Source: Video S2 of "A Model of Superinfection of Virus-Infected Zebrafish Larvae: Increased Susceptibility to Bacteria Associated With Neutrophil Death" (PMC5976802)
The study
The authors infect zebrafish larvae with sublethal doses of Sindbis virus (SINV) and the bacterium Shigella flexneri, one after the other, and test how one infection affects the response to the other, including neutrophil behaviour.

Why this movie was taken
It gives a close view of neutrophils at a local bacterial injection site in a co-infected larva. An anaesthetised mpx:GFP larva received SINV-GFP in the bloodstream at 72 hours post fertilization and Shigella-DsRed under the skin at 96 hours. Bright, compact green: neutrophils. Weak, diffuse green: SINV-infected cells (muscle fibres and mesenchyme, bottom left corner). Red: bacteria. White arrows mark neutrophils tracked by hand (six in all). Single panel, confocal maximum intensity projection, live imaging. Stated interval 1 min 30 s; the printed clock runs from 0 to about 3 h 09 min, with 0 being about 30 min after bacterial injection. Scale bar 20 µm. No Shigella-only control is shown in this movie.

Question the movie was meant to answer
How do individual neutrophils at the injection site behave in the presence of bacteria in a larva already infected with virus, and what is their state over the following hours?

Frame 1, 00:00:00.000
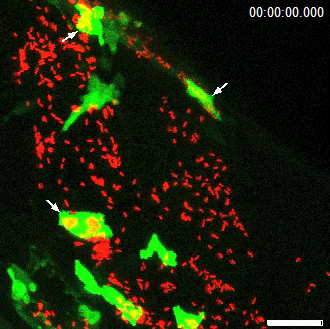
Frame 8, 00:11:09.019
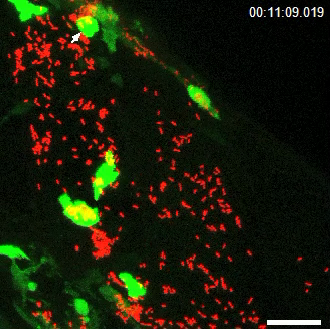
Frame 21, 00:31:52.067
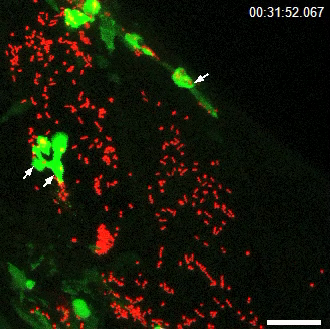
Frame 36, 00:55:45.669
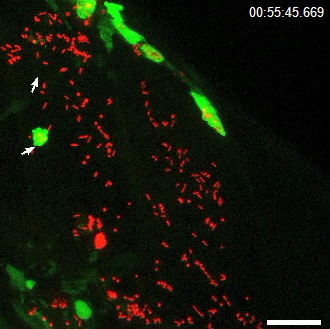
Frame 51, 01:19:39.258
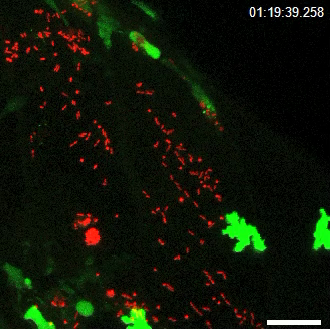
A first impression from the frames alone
A neutrophil pulls into two bodies on a long tether, and both pieces stay active after it parts. Seen: at frame 18 two GFP bodies are joined by a thin tether over about 40 µm, one body still on the bacteria-rich debris. The tether has parted by frame 19. The notes measured about 97 and 29 µm² for the pieces, together matching the earlier single cell. The larger piece migrates. The smaller keeps changing shape and holding DsRed for about 37 min. Inference: one end was anchored on sticky debris while the other crawled away, tearing the cell. The small piece may be a motile cytoplast. Two cells that had been touching remain possible.

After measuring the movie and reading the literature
Neutrophil seems to tear; both pieces later burst
In one virus-infected zebrafish larva, one immune cell at the remains of a dead neighbour appears to stretch into two bodies joined by a thin thread, the thread parts, and the large and small pieces each stay active before losing their contents separately, about 13 minutes apart.

This is one event in one larva, in one of five neutrophils whose death I followed. The decisive tests, a nuclear marker and the original z-planes, are not available.

Neutrophils normally crawl as one piece. Here a first neutrophil, full of bacteria, rounds up, fills with diffuse red and loses its GFP between frames 15 and 16. A single second neutrophil, from the lower left, is beside it at frame 15 and spread over its debris at frame 16. At frame 18 there are two bodies joined by an unbroken thread about 25 µm long and 1.5 µm wide. At frame 19 the thread has parted and both bodies carry stubs along its line. The large one, about 107-118 µm², moves off. The small one, 28-43 µm² for most of its life, stays nearby for about 38 minutes, changing shape and overlapping bacteria. No other object that small lasts more than two frames.

The first reader's description holds but stops early. The large piece loses its GFP at frames 34-36; the small piece enlarges, looks lobed and loses its GFP at frame 43, nearly 13 minutes later. Separate endings show two separate compartments by then.

Was it one cell? The pieces add up to about 25% more area than the earlier single cell, and that sum equals the newcomer plus the dead cell's leftover lobe. Area is too variable to decide (19 of 80 steps). Colour argues against the lobe: it was filled with diffuse DsRed, while the small body at frames 17-19 was nearly as clear as the newcomer, though it reddens somewhat by frames 24-28. Two touching cells remain possible: in the control panel of Video S1 two cells look like one for a frame. I put one cell splitting at about 75%. That pulling caused it, that lysis ended it, and that the small piece lacks a nucleus are inferences. Stretching alone is not enough: another neutrophil formed a dumbbell and recovered.

Figure 4E labels the large piece as dying neutrophil '1', with the small piece visible but unlabelled; movie arrows follow both. No passage read describes splitting. The nearest papers opened show cytoplasmic fragments ejected by zebrafish neutrophils and motile neutrophil cytoplasts in mice. New here is one watched thread-and-parting origin, with late separate endings. Video S1 has only looser parallels, and nothing ties the event to the virus. Hand counts might score one such cell twice.

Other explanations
(1) Two intact neutrophils in contact, one hidden in projection or arriving unseen (about 15%). For: in the control panel of Video S1, f82-84, two separate cells look like one thread-joined cell for a single frame. Against: no second cell at f15, matching stubs, lasting small size. (2) Small body is the surviving upper lobe of the first dead cell (about 8%). For: 26 µm² at f15, right place; newcomer + lobe = 144 µm², equal to the later sum. Against: that lobe filled with diffuse DsRed (red p10 59-89 within bright green, f12-15) and dimmed together with the dying body, while the knob/small body at f17-19 has p10 18-23, near the newcomer's 11-15. (3) Drift, repeated frames or rendering: excluded; static bacteria hold place and all frames differ. (4) Inert debris: against it, shape change through f42. (5) The small piece's end is engulfment, focus loss or other, not lysis (about 10%): bacteria stay in focus and faint remnants remain at f43. The jump in area at f41 could also be flattening or joining another fragment.

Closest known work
Nearest opened: PMC8298094 (passages): zebrafish mpx:GFP neutrophils at wounds stretch, bud and release balloon-like cytoplasmic structures and debris that become propidium-iodide positive. Same species, label and fragment formation; there violent DNA-linked ejection in swarms, here a thread to a body that stays active 38 min. PMC13419584 (passages, 2026 preprint): motile mouse lung neutrophil cytoplasts, shown with a nuclear dye, associating with bacteria. PMC13105093 (passages, 2026 preprint): mouse cytoplasts after vital NETosis take up and kill bacteria. PMC5976802 (source, passages): neutrophil death only. PMC5507465 (passages): Shigella-related neutrophil death in zebrafish, no splitting in the passages read. Abstracts only: PMC10431918, PMC3808352 (rear detachment or retraction). PMC4529131 (Yipp 2012): tried, not available. Cytothripsis of T cells: memory lead; search found nothing. Left as new: one directly watched thread-and-parting origin at a bacterial site, with separate late GFP loss of each piece.

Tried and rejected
Area conservation as proof of one parent: rejected; it fits newcomer plus dead lobe equally well, and single-frame area is noisy (19 of 80 steps rise 19% or more). Summed green: saturated. Automatic search for thread-joined bodies: 4 hits in 414 objects of Video S2 (f18 has a 17 µm gap; a larger object at f119 has 27 µm), 51 of 2438 in the Shigella-only and 31 of 969 in the co-infected panel of Video S1. The control hit inspected (f83) was touching cells, so hits are not events and no condition comparison is made. Long-lived small objects in the co-infected panel are mostly slow and amid muscle GFP; not counted. My first version said 24 of 28 small object-frames; the correct number is 20.

